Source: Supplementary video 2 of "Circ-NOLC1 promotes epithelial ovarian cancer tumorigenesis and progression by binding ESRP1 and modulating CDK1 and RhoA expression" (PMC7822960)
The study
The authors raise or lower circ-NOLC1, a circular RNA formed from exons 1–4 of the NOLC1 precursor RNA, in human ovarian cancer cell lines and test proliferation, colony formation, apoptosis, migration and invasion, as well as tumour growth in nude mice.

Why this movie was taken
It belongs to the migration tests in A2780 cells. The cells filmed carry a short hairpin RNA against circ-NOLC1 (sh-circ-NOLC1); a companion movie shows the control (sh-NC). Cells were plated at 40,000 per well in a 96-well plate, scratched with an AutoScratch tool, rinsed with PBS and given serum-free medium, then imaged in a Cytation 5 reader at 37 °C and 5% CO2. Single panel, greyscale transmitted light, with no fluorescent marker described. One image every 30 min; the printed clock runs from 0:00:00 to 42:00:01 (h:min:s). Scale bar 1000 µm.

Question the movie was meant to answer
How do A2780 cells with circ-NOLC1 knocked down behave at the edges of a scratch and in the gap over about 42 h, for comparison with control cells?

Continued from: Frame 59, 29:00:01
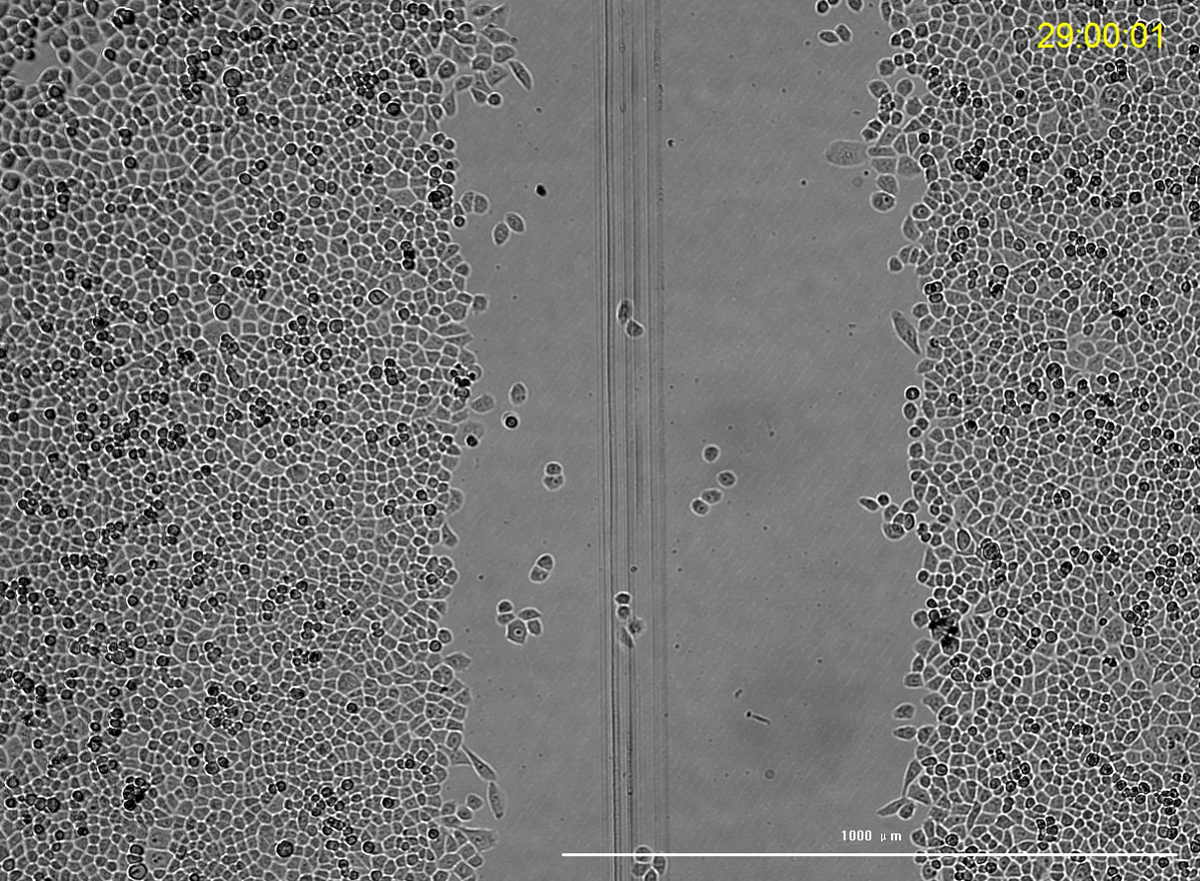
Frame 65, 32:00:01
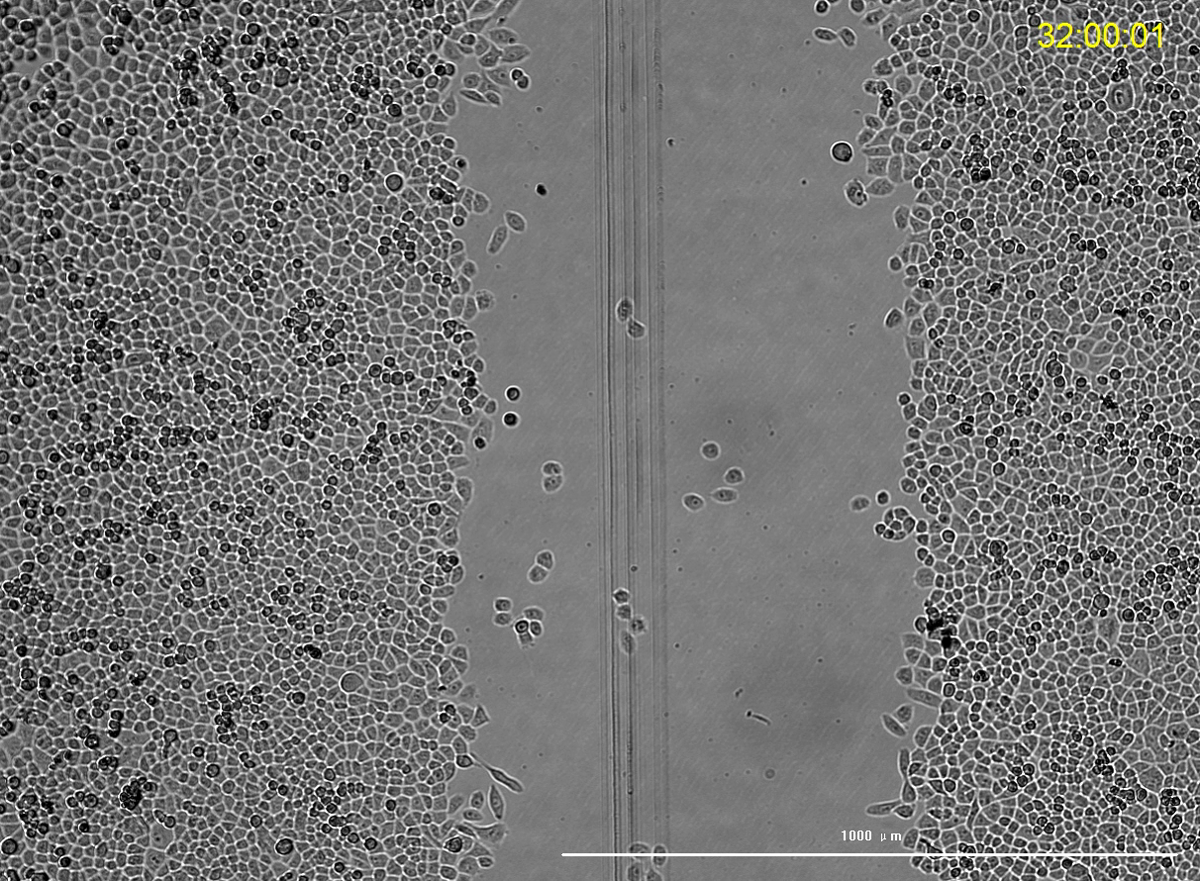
The knockdown cells still lose their invading edge cells to division. The broad cell that had led one front held its shape until about 31:00, then rounded up by 31:30 and is now a large sphere without its forward tip, probably in mitosis. At the other front a tapered cell rounded by 30:30 and is a compact pair by 31:30–32:00. The largest member of a small gap group has also become two.

Persistent crawling is still possible: the second spindle cell gained roughly 45 µm, about 15 µm/h, and overtook the one it had followed, so the slow front reflects few polarised cells rather than weak motors in all. Two of the four related gap cells separated by about 25 µm more, while the gap stays largely open.

My expectation of prompt mitosis for the gap cell that rounded by 29:00 is weaker: it remains dark, round and undivided three hours later, so mitotic delay or death is possible. Its neighbour has now rounded too.

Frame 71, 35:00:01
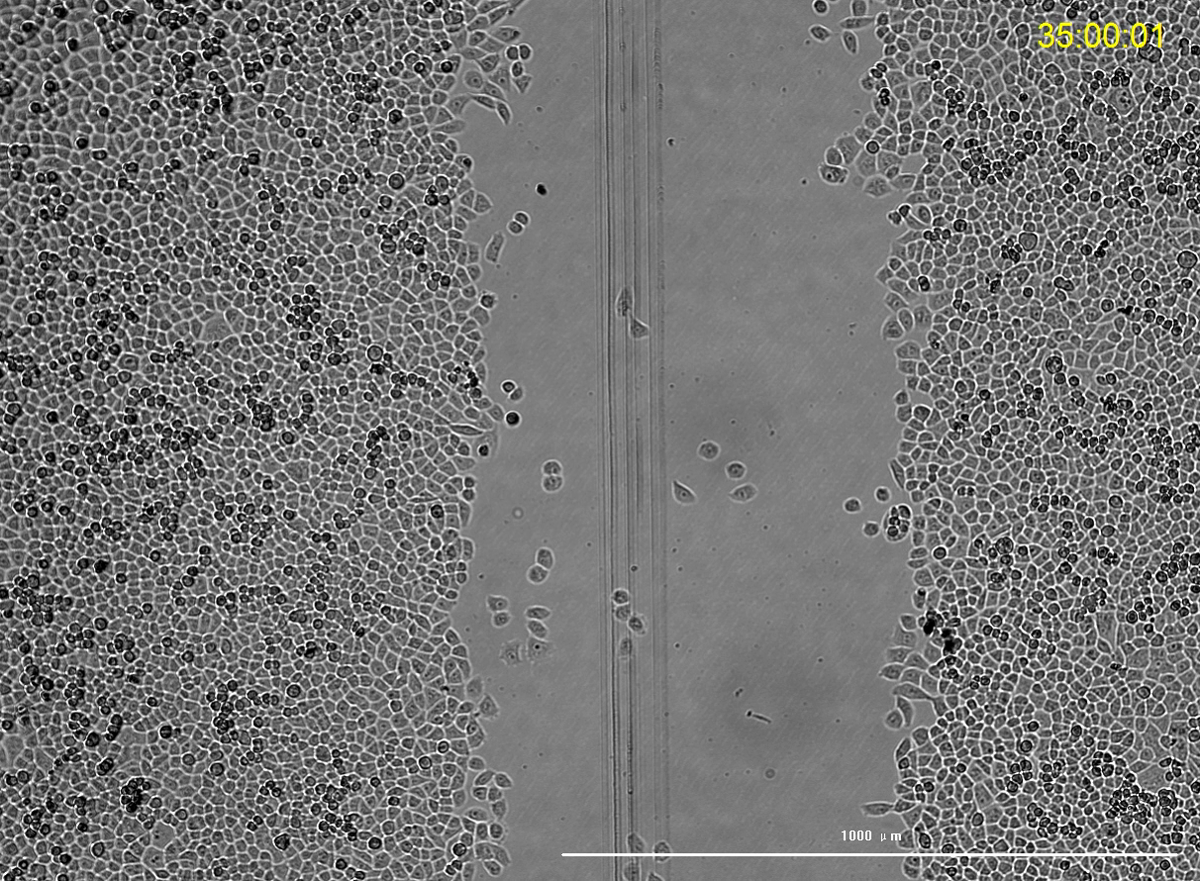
The knockdown cells are finishing the divisions under way and re-spreading, but the daughters disperse without invading. The large sphere at one front is apparently two cells by about 33:30, and that group has flattened against the margin by 35:00. At the other front, a long spindle cell lost its stretched shape by about 33:00, leaving compact cells there, and a detached spindle cell is now a tight pair. Progress made by individual polarised cells is thus repeatedly interrupted.

Two of the four related gap cells moved in different directions, each by about 25–30 µm, nearly doubling their separation. They can generate traction, but apparently without a shared directional cue. The groove pair has elongated and spread, perhaps through contact guidance. The fronts gained at most about a cell diameter.

One of the two dark, rounded gap cells has divided, so rounding there was not simply death; the other remains dark and undivided.

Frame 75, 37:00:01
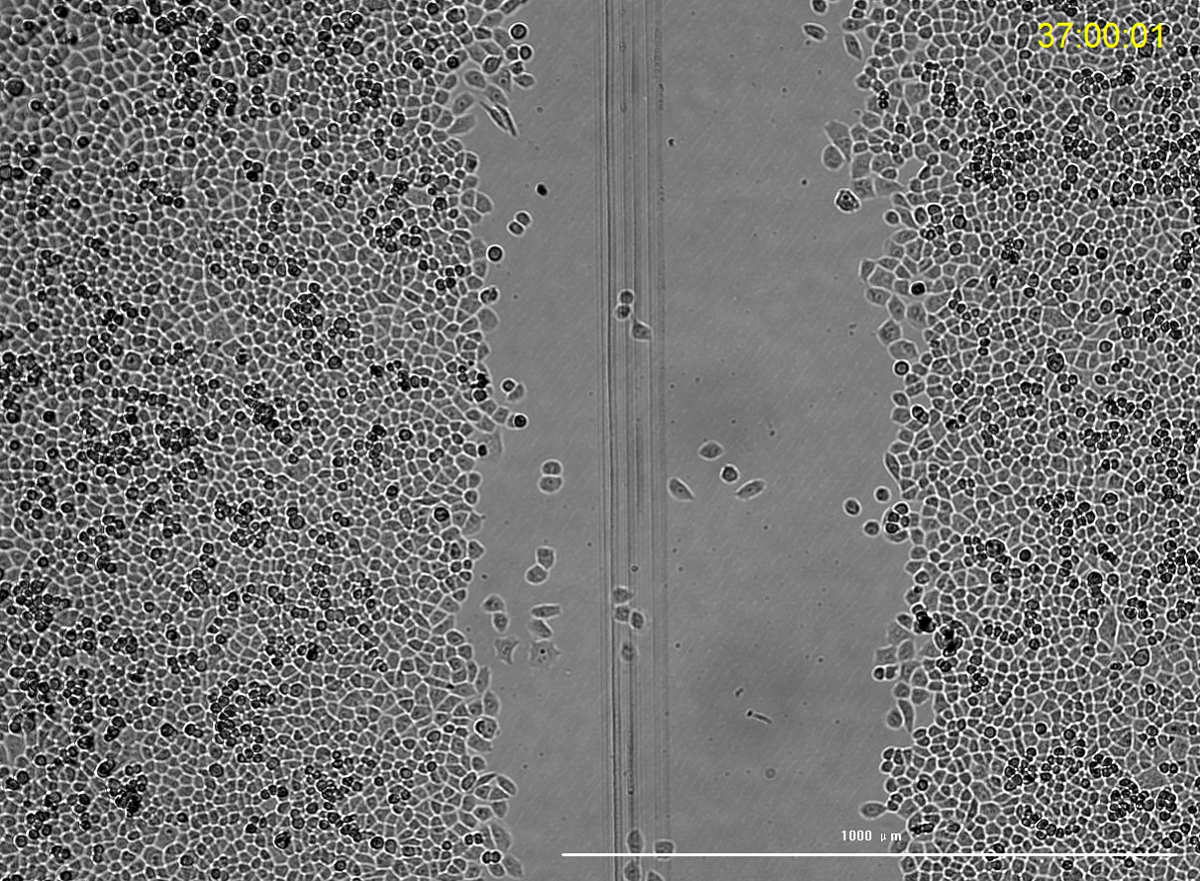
The knockdown cells are entering another round of divisions while both fronts creep inward at about their fastest pace so far. One of the four related gap cells is rounding at 37:00, about 17.5 h after its parent rounded near 19:30, close to the interval of about 17 h measured before. If it divides, their cycling has not slowed much despite prolonged serum-free medium. The upper groove cell rounded at 35:30 and is two compact cells by 36:00, so any guidance by the groove was cut short. A tapered cell just outside one front has become a sphere, probably entering mitosis. At the tip of the opposite front's advanced group, another cell has been rounded and blebbing since about 30:30 with its nucleus and nucleolus still visible. That argues against mitosis; strong cortical contraction on weak adhesion, or injury, is likelier.

Crawling continues in scattered cells: two parallel spindles at one front extend about 20 µm further, and two flat gap cells have pulled apart by a similar distance. The gap narrows by 20–25 µm in two hours, to roughly 0.62 mm, as the margins themselves edge forward. Crawling and crowding by new cells could both contribute, and circ-NOLC1's share is still pending comparison with sh-NC.

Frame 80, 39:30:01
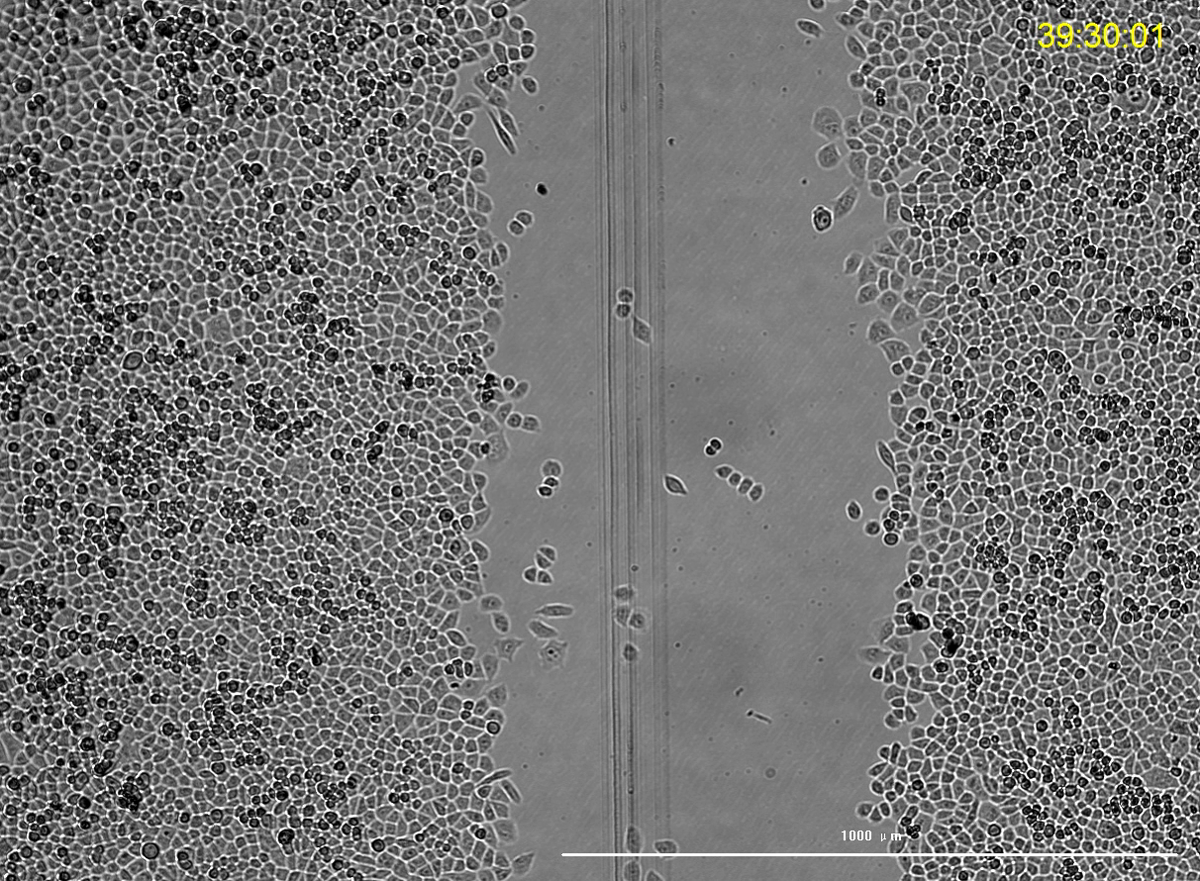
The knockdown cells complete another round of divisions, confirming that one lineage keeps cycling through almost 40 h in serum-free medium. Of the four related gap cells, the one rounding at 37:00 divides by about 38:00, another rounds and is two by about 38:30, and a third is a compact pair by 39:30; the fourth remains a spindle. For the two whose birth was clear at 20:00, that is a cycle of about 18–19.5 h, slightly longer than before, which could be mild slowing or ordinary variation between sisters. Both cells of another gap pair divided by about 38:30, roughly 20 h after their birth, and one of a third pair by 39:30. The sphere beside one front has also doubled.

The blebbing cell at the opposite front has still not divided and keeps a visible nucleus. It has shifted outward by about 40 µm with a tapered cell close behind it; bleb-driven movement, a push from that neighbour or passive displacement could each explain this.

Both fronts edge inward, narrowing the gap by about 30 µm in 2.5 h to roughly 0.59 mm, one spindle extends about 25 µm and two broad cells have parted from the margin. Proliferation and slow advance now run together, but most of the wound stays open.

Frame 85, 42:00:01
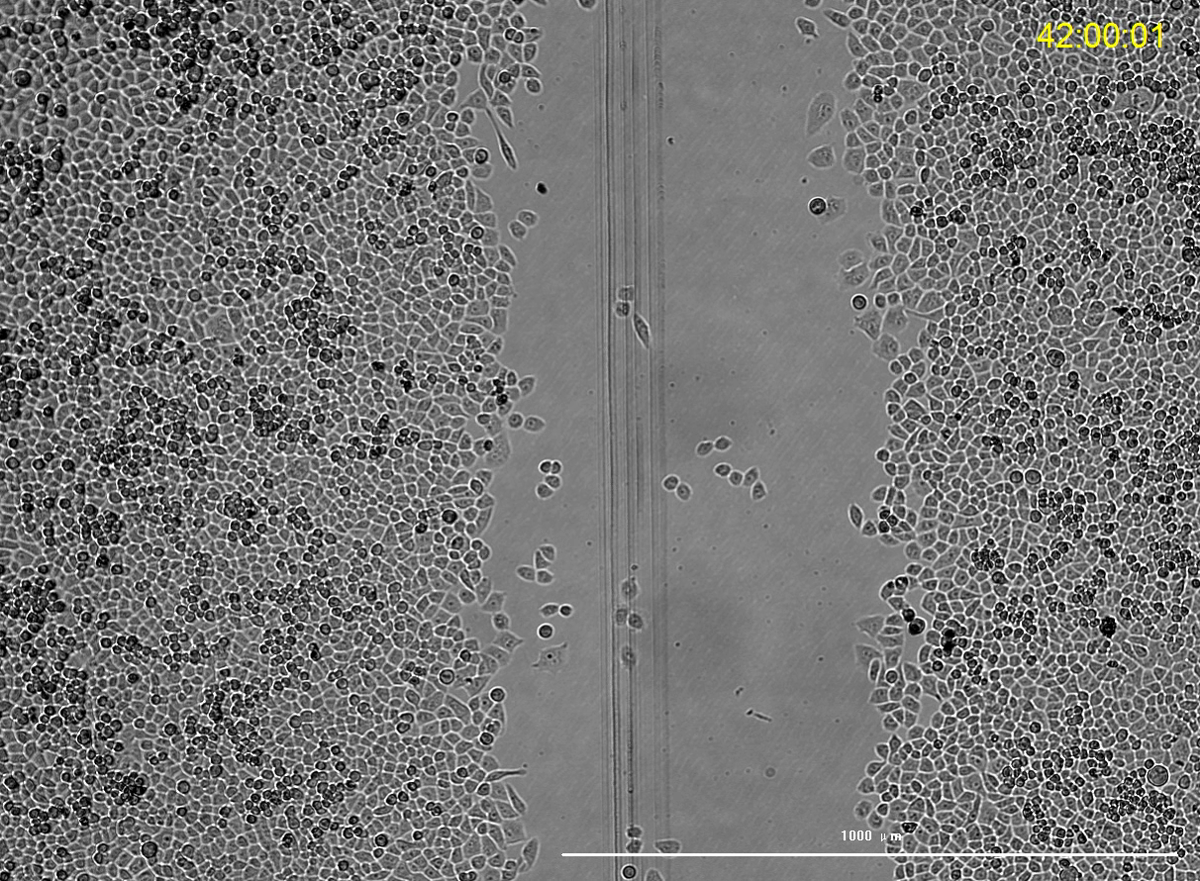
The knockdown cells end the movie still proliferating, with most of the wound open. The fourth related gap cell, the last spindle, contracted at 39:30 and is two by about 40:00. One founder has thus become eight cells in small clusters: mitotic rounding recurred after about 18–20.5 h in this cycle against about 17 h before, so cycling slowed modestly at most. Near one front, a flattened gap cell became a pair by about 41:00 and its neighbour is now a sphere, probably entering mitosis. In another gap group, a cell rounded at 41:00 and is two by 41:30.

The blebbing cell at the opposite front broke into dark lobes at 41:00 and drew back into a smaller, smooth, dark sphere by 41:30. Its nucleus was still visible at 40:30, so collapse and death seem likelier than normal division, though a failed cytokinesis or stacked daughters could look alike. The tapered cell behind it has flattened against it.

One edge spindle lengthens by about 20 µm, and two broad cells remain detached ahead of the margin. The gap is about 0.57 mm, closed by a little under a third in 42 h. Sparse, unpersistent polarity probably limits closure, but new cells at the edges may also push it forward. Attributing the pace to circ-NOLC1 loss requires sh-NC.

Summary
A2780 cells with circ-NOLC1 knocked down filled their own layer by dividing, and entered the wound slowly but at an increasing pace. At 0 h, loosely packed cells faced a gap about 0.8 mm wide. By 12 h, division, and probably spreading, had filled much of the bare plastic behind the fronts, which had hardly moved (gap narrowing about 2 µm/h). By 25:30 the layer was continuous, and scattered edge cells had become tapered and crawled, at best about 10–15 µm/h. Crawling requires a polarised cell that grips the substrate; mitotic rounding loosens that grip, and several leading cells lost their forward shape when they divided. Isolated gap cells kept cycling without serum: one founder made two cells by 2:30, four by 22:00 at the latest and eight by about 40:00. Some of its descendants moved apart, then formed small clusters again by division. In the last 10 h the gap narrowed at about 10 µm/h as the margins themselves edged forward. At 42 h it was still about 0.57 mm wide, closed by a little under a third, with dark, rounded cells crowded over the layer.

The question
Knockdown cells at the scratch edges survive, divide and occasionally polarise, but advance slowly, partly as individuals or small groups and later also as a creeping margin, and leave most of the gap open: compare 0:00, 12:00, 25:30 and 42:00. Gap cells mostly multiply near where they were stranded, as 12:00, 35:00 and 42:00 show. In the companion movie, taken here as sh-NC, a gap of the same starting width narrows to about 0.41–0.44 mm, nearly half closed, and is already faster in the first 12 h (about 5 against 2 µm/h). Slower closure after knockdown fits this pair, but does not prove a migration effect: there is one field of each, and the companion layer began denser (about 98–99% of the plastic behind the fronts covered, against 90–92%), with more stranded cells in its gap. Division also adds cells at the fronts in both, so narrowing does not measure motility alone. Elsewhere, lowering this RNA reduced migration of prostate cancer cells (PMC7820754), whereas raising it reduced migration of cervical cancer cells (PMC12175339), so its role depends on cell type.

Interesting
1. Cycling persists without serum. Gap cells of several lineages took about 17–21 h per cycle, early and late births overlapping, so there is no clear slowing; this suggests autocrine or retained growth signals. Companion gap cells also cycle, a few of them in about 16–18 h. I am confident of the divisions, not of a difference between conditions. Track many lineages in both, with a FUCCI cell-cycle reporter and growth-factor receptor inhibitors.

2. One large cell at a front stayed rounded and blebbing from about 30:30 to 40:30 with its nucleus visible, moved outward, broke into dark lobes at 41:00 and became a smaller smooth sphere by 41:30. The long blebbing is clear and does not look like mitotic arrest; death, bleb-based movement or a failed division are guesses. Label chromatin, the actin cortex and caspase activity, and compare frequency with sh-NC.

3. Dark, rounded cells accumulate in clusters on the layer, more at 35 and 42 h than at 12 h, while open plastic remains nearby. The companion layer shows the same, at least as strongly, so this tracks crowding rather than knockdown. Crowding may force cells upward or out rather than into the wound; extrusion is a guess, as mitotic or dying cells could look alike. Use confocal depth imaging, viability dye and phospho-histone H3, and vary plating density.

